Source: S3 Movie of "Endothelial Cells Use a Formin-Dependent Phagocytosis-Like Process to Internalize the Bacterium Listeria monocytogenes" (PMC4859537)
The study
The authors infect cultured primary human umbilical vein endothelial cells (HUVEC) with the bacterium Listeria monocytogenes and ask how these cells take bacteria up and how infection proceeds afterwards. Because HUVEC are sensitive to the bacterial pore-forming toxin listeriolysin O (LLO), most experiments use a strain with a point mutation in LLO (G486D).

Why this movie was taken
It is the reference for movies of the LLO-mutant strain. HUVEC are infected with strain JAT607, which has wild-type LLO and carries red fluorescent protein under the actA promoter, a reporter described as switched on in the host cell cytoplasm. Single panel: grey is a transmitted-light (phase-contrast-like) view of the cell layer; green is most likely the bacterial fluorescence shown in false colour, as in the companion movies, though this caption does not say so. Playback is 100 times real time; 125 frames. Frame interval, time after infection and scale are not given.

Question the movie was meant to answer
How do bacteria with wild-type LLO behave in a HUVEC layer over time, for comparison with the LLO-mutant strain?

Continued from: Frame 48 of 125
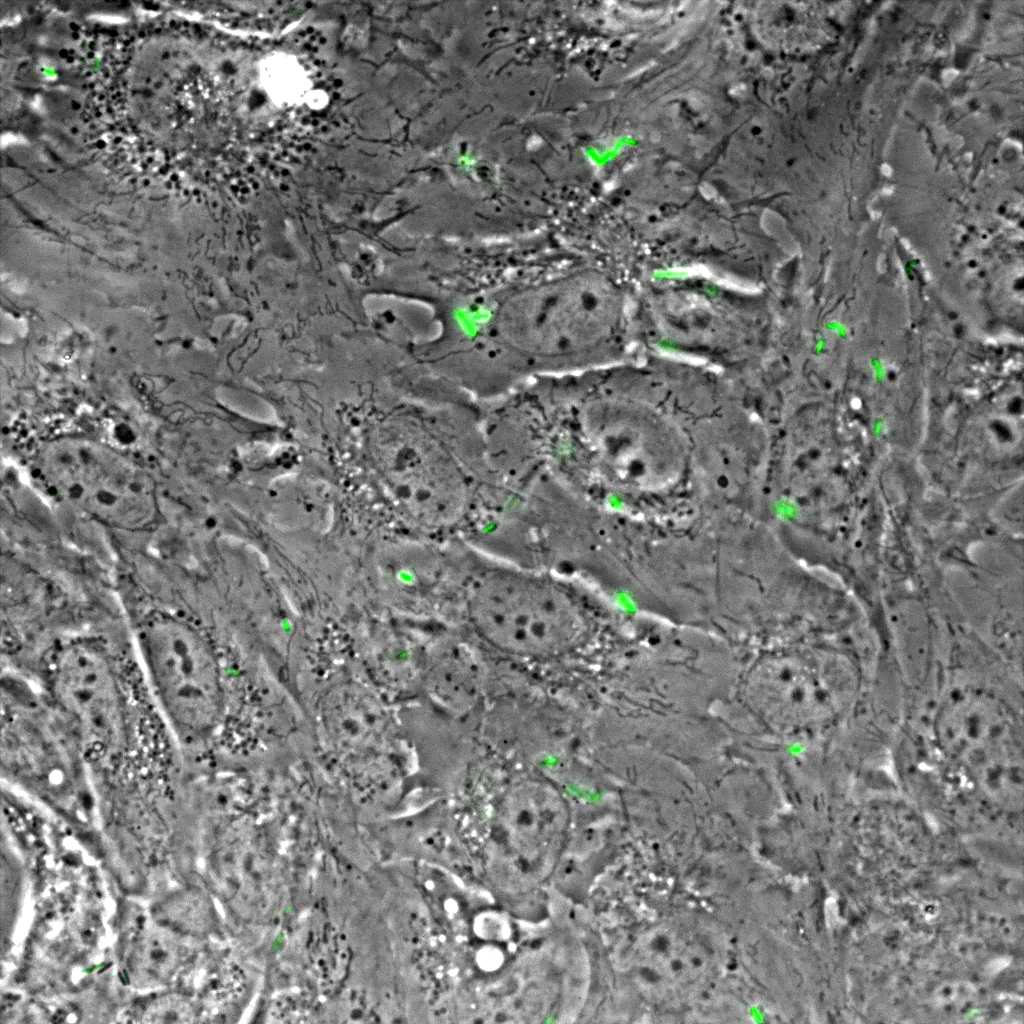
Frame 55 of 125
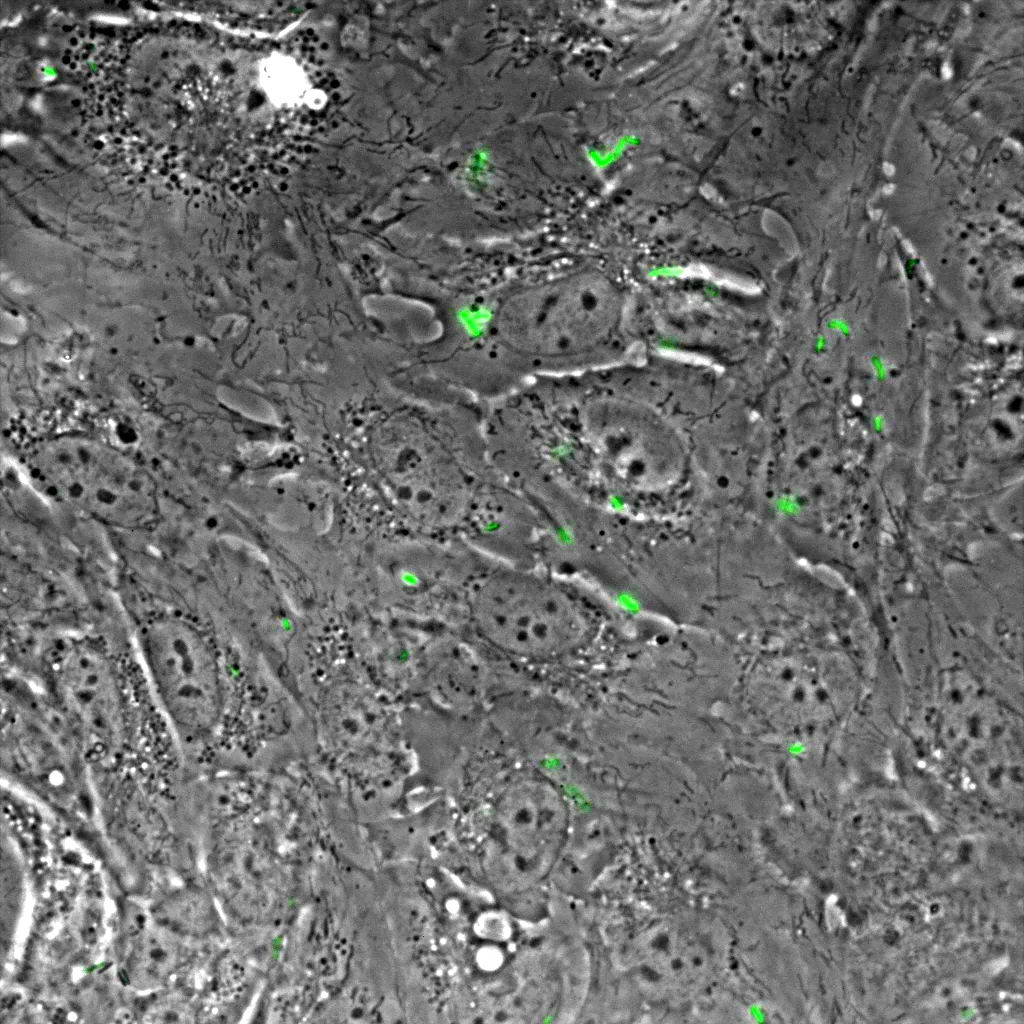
At least one bacterium is still being propelled through the thin cytoplasm, and the case for actin propulsion is now stronger. The rod beside the anchored bacterium blurs into a faint ring and fades from focus, and the dark streak behind it fades within a few frames, as a disassembling tail would. A blurred rod then appears several body lengths away, toward the cell margin, with a narrow, phase-dark streak four to five body lengths long behind it. The streak points back to where the earlier rod was lost, so this is probably the same bacterium after another sharp turn. The gap in tracking still leaves a different bacterium possible, and there is no actin label.

In the cell above, two bacteria turn within a small area instead of crossing the cytoplasm. Their blurred signals part, approach and overlap again, passing in and out of focus, which fits tight looping in depth.

Lower in the layer, a rod pivots with little net travel. The large clumps remain anchored, replication is not evident, and the endothelial cells stay spread.

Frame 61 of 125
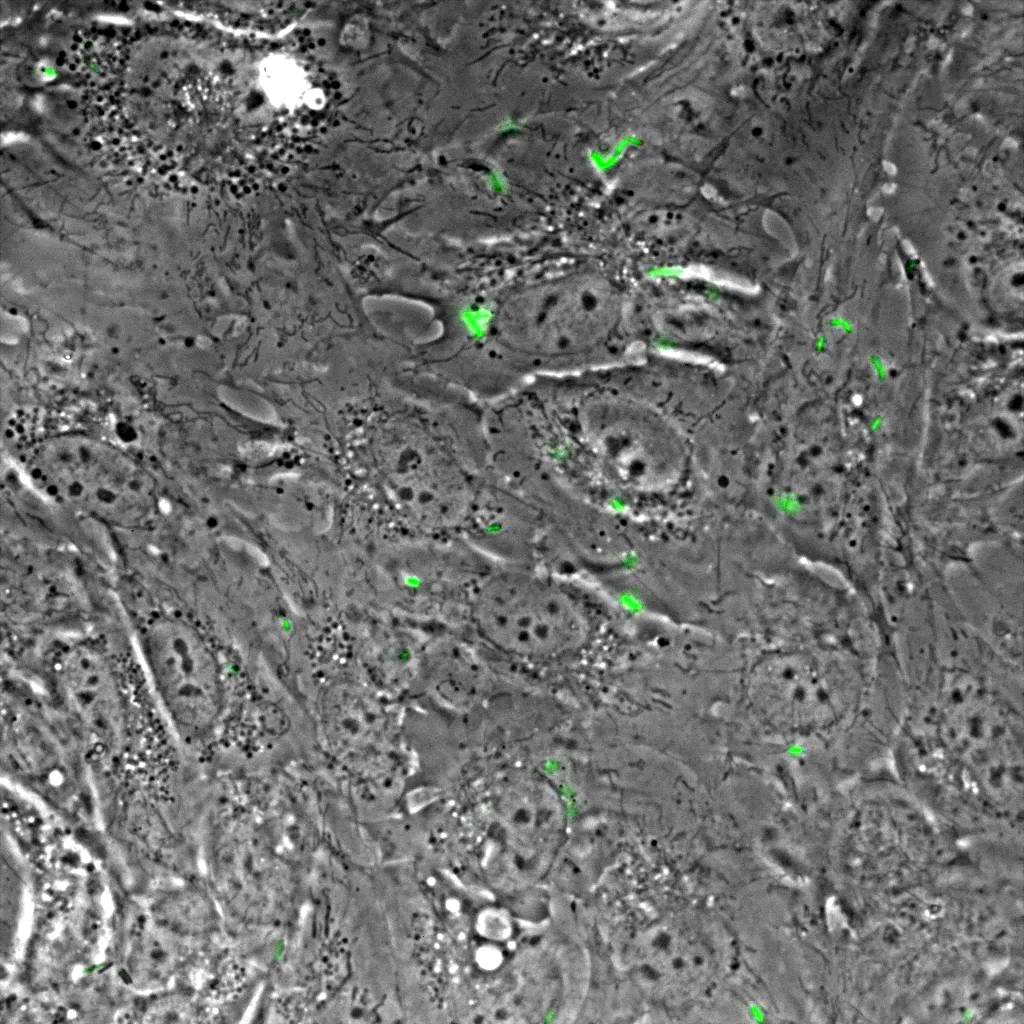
The travelling bacterium is still being propelled near the cell margin, now with strong evidence that it makes its own tail. It heads toward the bright margin, then bends and runs alongside it, again at a little over half a body length per frame. The phase-dark streak travels with it: the cytoplasm along the margin darkens only as the bacterium passes, the streak curves along its recent path, and the stretch farther back is lost. A fixed host fibre would not do that. An actin tail assembled by ActA and Arp2/3 at one pole and disassembling at its older end would, although actin is unlabelled. The bacterium has not visibly pushed into the neighbour; the margin may be deflecting it.

In the cell above, the two bacteria approach, then lie well apart, one with a curved dark streak behind it, probably a second tail, though dark mitochondria lie close by. Their large separation in a single frame leaves identities uncertain.

Most other bacteria remain anchored, and the endothelial cells stay spread.

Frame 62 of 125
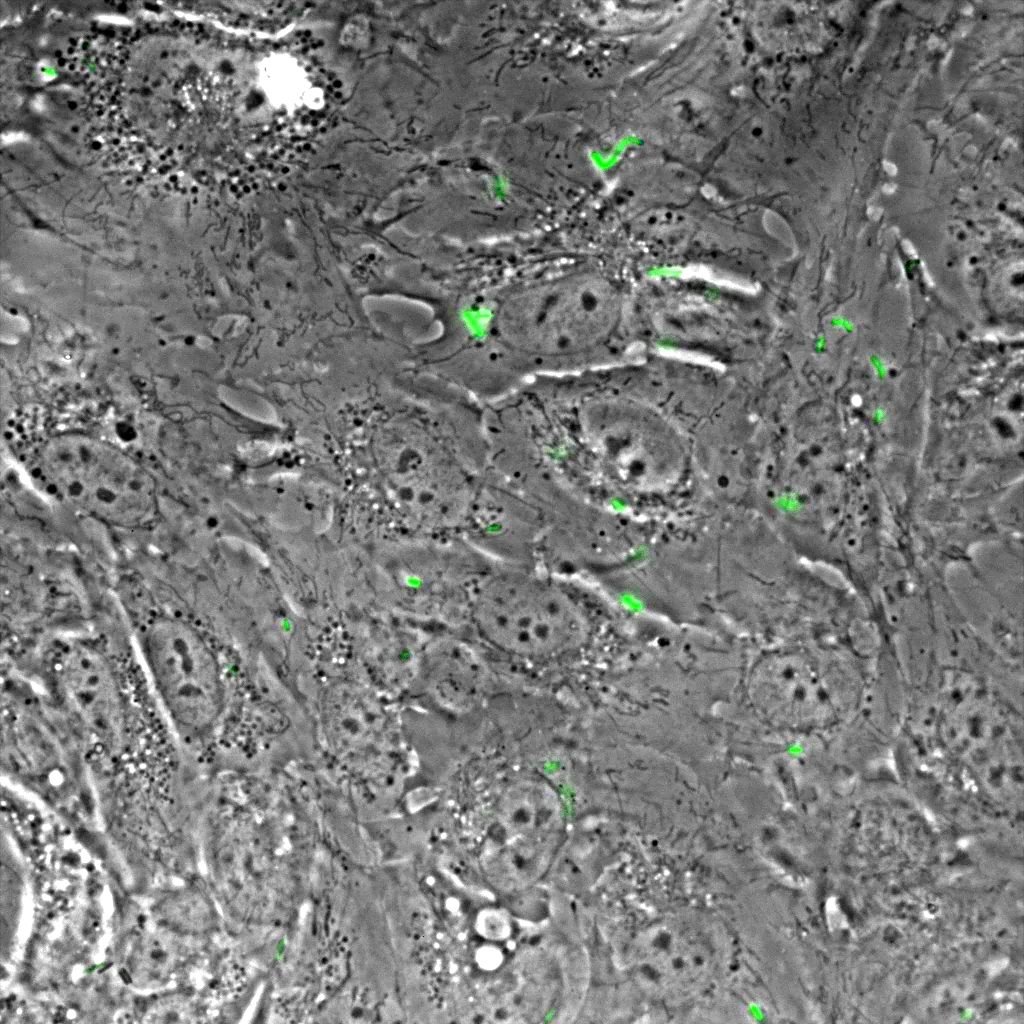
At least two bacteria keep moving, each behaving as if pushed from behind. In the upper cell, the bacterium with the dark streak swings its long axis and advances a fraction of a body length toward the granules. The darkest part of the streak stays almost where it was while the bacterium moves ahead of it. In other work, actin in *Listeria* tails stays nearly stationary in the cytoplasm while ActA drives new assembly at the bacterial surface. This streak fits that, though one step without an actin label cannot exclude a host fibre. The second bacterium there is no longer visible, probably because it left focus.

The bacterium near the lower cell's margin covers about another half body length, now curving away from the bright edge, so it still shows no entry into the neighbour. On the opposite side of the layer, a previously sharp rod blurs and shifts slightly, possibly starting to move.

Most other bacteria stay anchored, and the endothelial cells show no new damage.

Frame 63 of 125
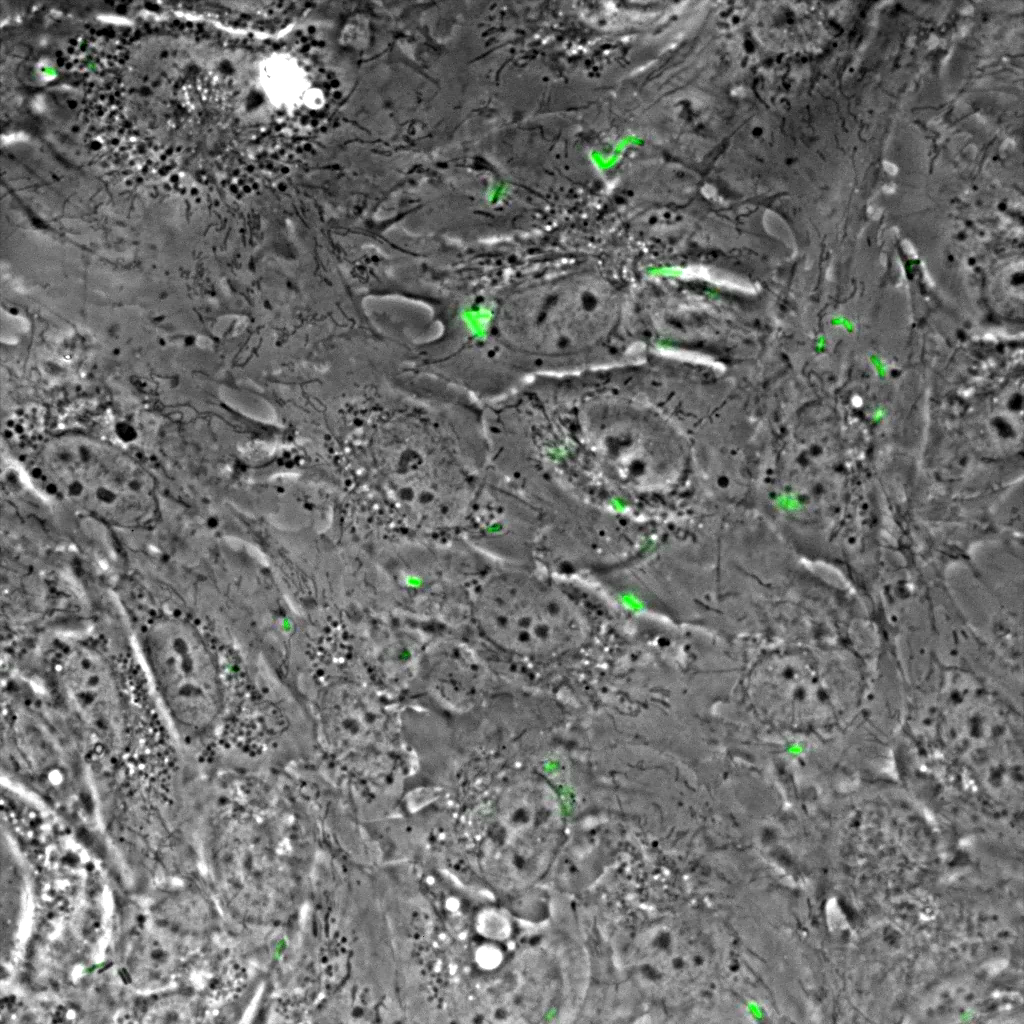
The two motile bacteria are still being pushed through host cytoplasm, and the one near the lower margin is now turning back into its cell. It covers about another half body length away from the bright margin toward the granule-rich perinuclear cytoplasm, while a dark curved streak remains along the path behind it. Continued steering with the streak at the rear fits ActA-driven actin assembly at one pole. This pass at the margin has therefore produced no visible entry into the neighbour. Its dim signal probably means it is moving slightly out of focus.

In the upper cell, the other bacterium tilts its long axis and advances only a fraction of a body length toward the granules. Dark material stays on its trailing side, but one step cannot show whether this tail is growing or just shifting in focus.

Most other bacteria stay anchored. Granules and mitochondria rearrange in the neighbouring endothelial cells, while their nuclei and spread shape persist, so ordinary transport continues without visible new toxin injury.

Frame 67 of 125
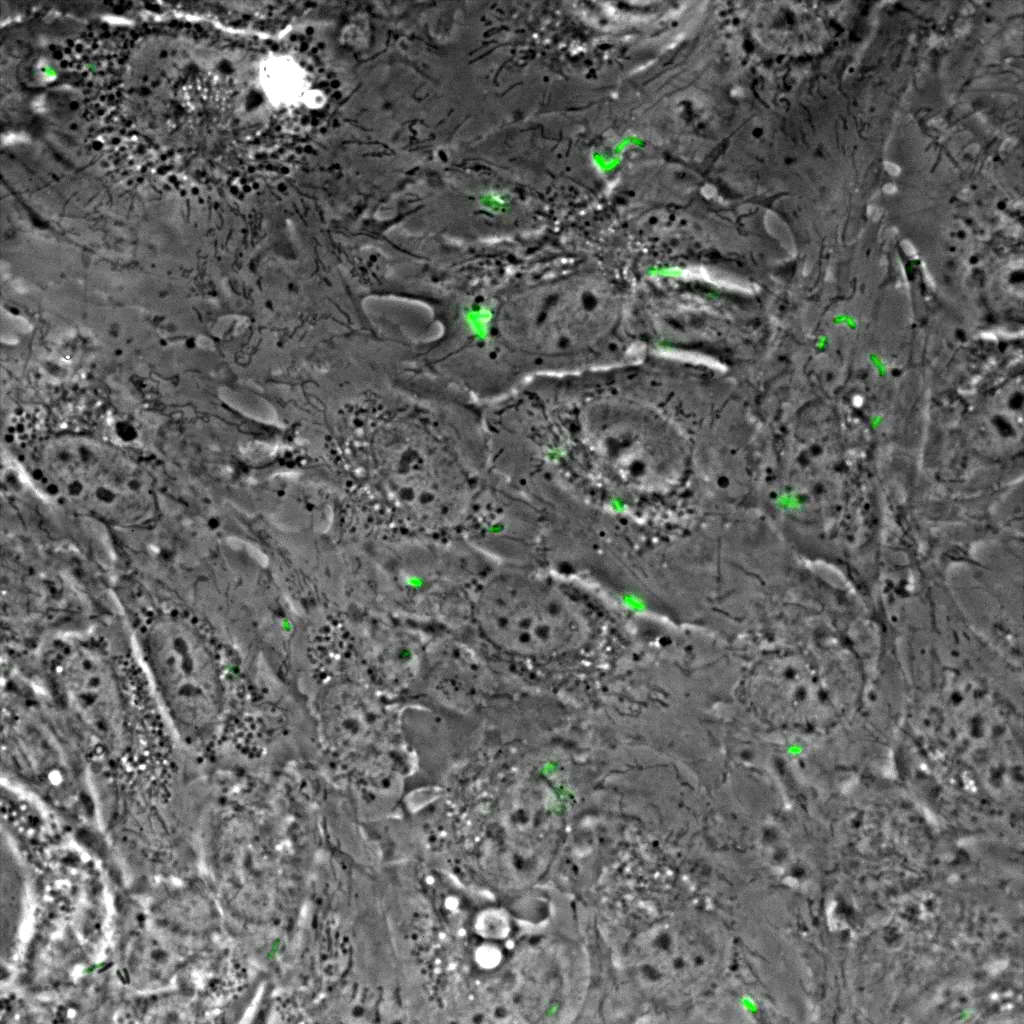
The bacteria still move within their host cells, but neither of the two clear travellers is making sustained progress that can be followed. In the lower cell, the traveller fades as it turns back from the margin, and its dark streak can no longer be traced. It probably left the focal plane near the thicker perinuclear cytoplasm, although no reappearance confirms that. Loss of fluorescence through lysis is less likely, since this cell stays intact and earlier fades were followed by signals nearby.

In the upper cell, the bacterium swings to a flatter orientation while its signal broadens and blurs, ending less than a body length away. It may be turning in place, tilting out of focus, or overlapping the partner lost earlier, so its tail cannot be judged.

Near a lower nucleus, two blurred bacteria change orientation, probably by local pivoting. Most others stay anchored. Some endothelial margins and pale compartments remodel, but the cells remain spread, without general toxin damage.

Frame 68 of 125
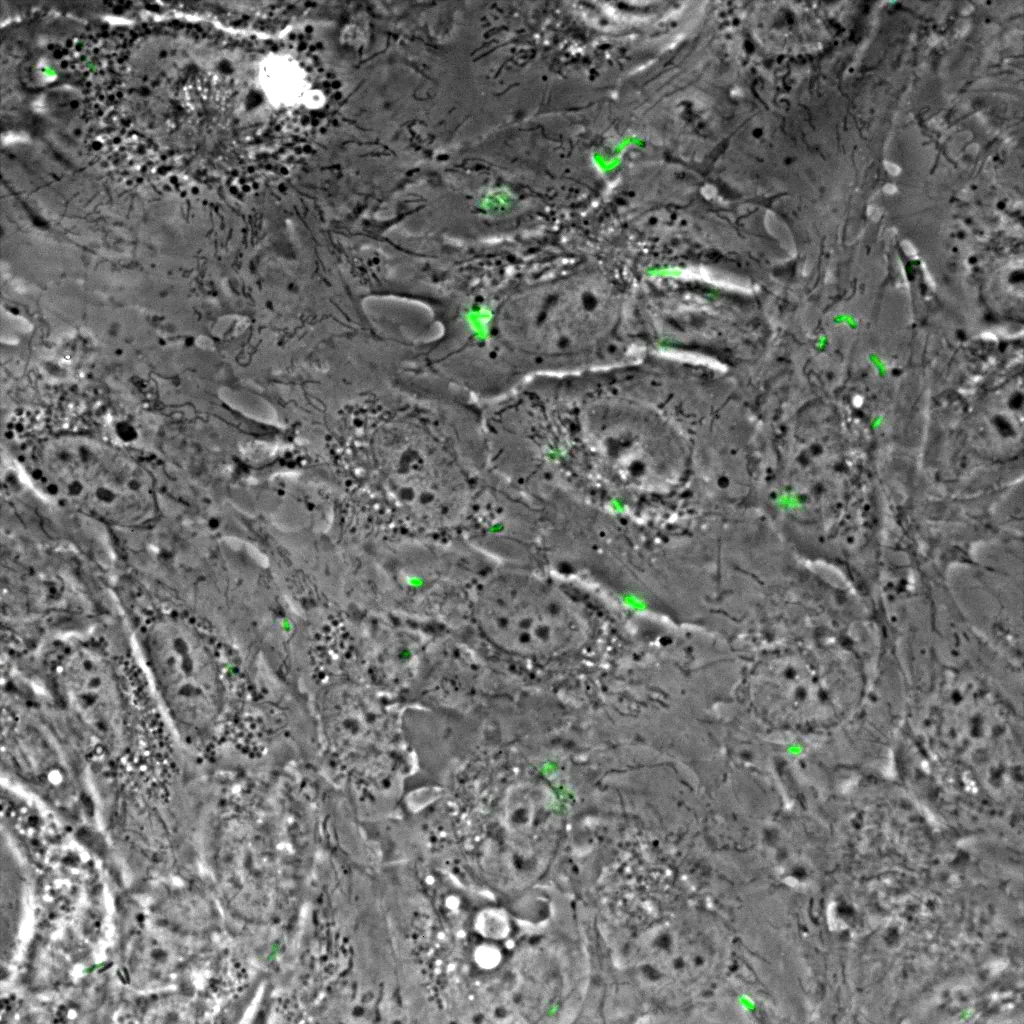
The infection makes no visible advance over this single step: most bacteria hold their places in the host cells, and neither earlier traveller resumes a path that can be followed. The lower-cell bacterium has not reappeared, so its loss from focus remains only the likeliest explanation.

Above a nucleus in the upper part of the layer, one bacterial signal breaks into a dimmer, more diffuse patch without clear net travel. That fits bacteria tilting or moving in depth better than propulsion across the cytoplasm, and is too fast to be a change in actA expression. A faint signal also appears in the droplet-rich cell, probably a bacterium coming into focus.

Beside a lower nucleus, a dim bacterium shifts slightly among dark granules that also rearrange a little, so host transport or jostling could account for it. The endothelial cells keep their nuclei, mitochondria and margins, with no new sign of toxin injury.

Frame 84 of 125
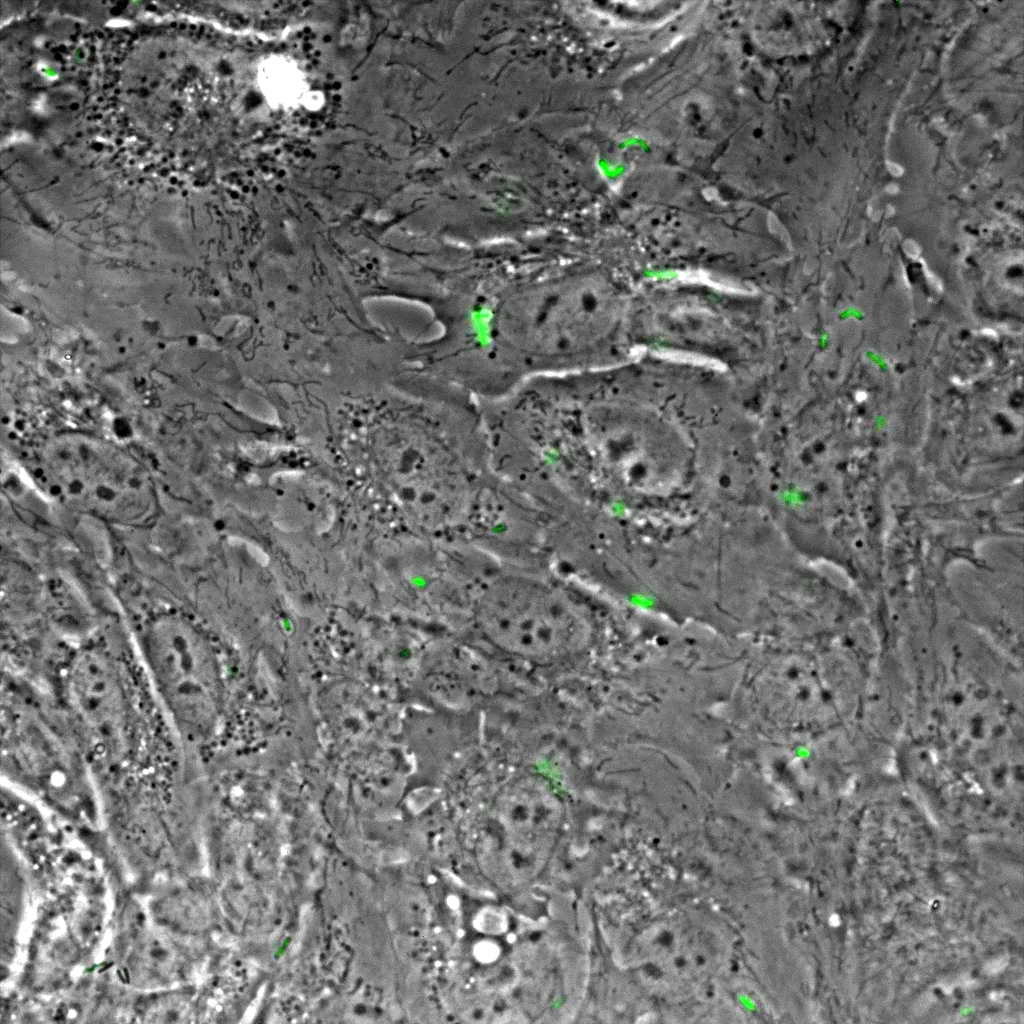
The lower cell's traveller is probably back, crossing the thin cytoplasm out of focus. A faint signal appears a few frames into the interval on the far side of the granules where it was lost, and moves steadily toward the opposite part of the cell at nearly half a body length per frame, until it is too faint to see. Straight, paired bright and dark streaks lie behind it, as expected of an out-of-focus actin tail. The gap in tracking leaves another bacterium possible, but its place, pace and streaks favour focus loss over lysis.

The upper cell still carries at least two motile bacteria, which circle over and beside its nucleus rather than crossing to its margin. Their diffuse signal separates into two, fades, returns as two compact bodies, merges again and ends faint. Such rapid parting and rejoining is too fast for division and fits ActA-driven turning in depth; no tail can be followed.

Elsewhere, bacteria only shift locally. The V-shaped pair draws slightly apart from the adjoining rod, and another bent signal becomes a clearer chevron. Daughters hinged at a division site could look like this, though pivoting pairs would too, so replication remains unproven.

Endothelial margins and pale compartments remodel near the lower nuclei, yet the cells stay spread, so sustained infection still causes no obvious widespread toxin damage.

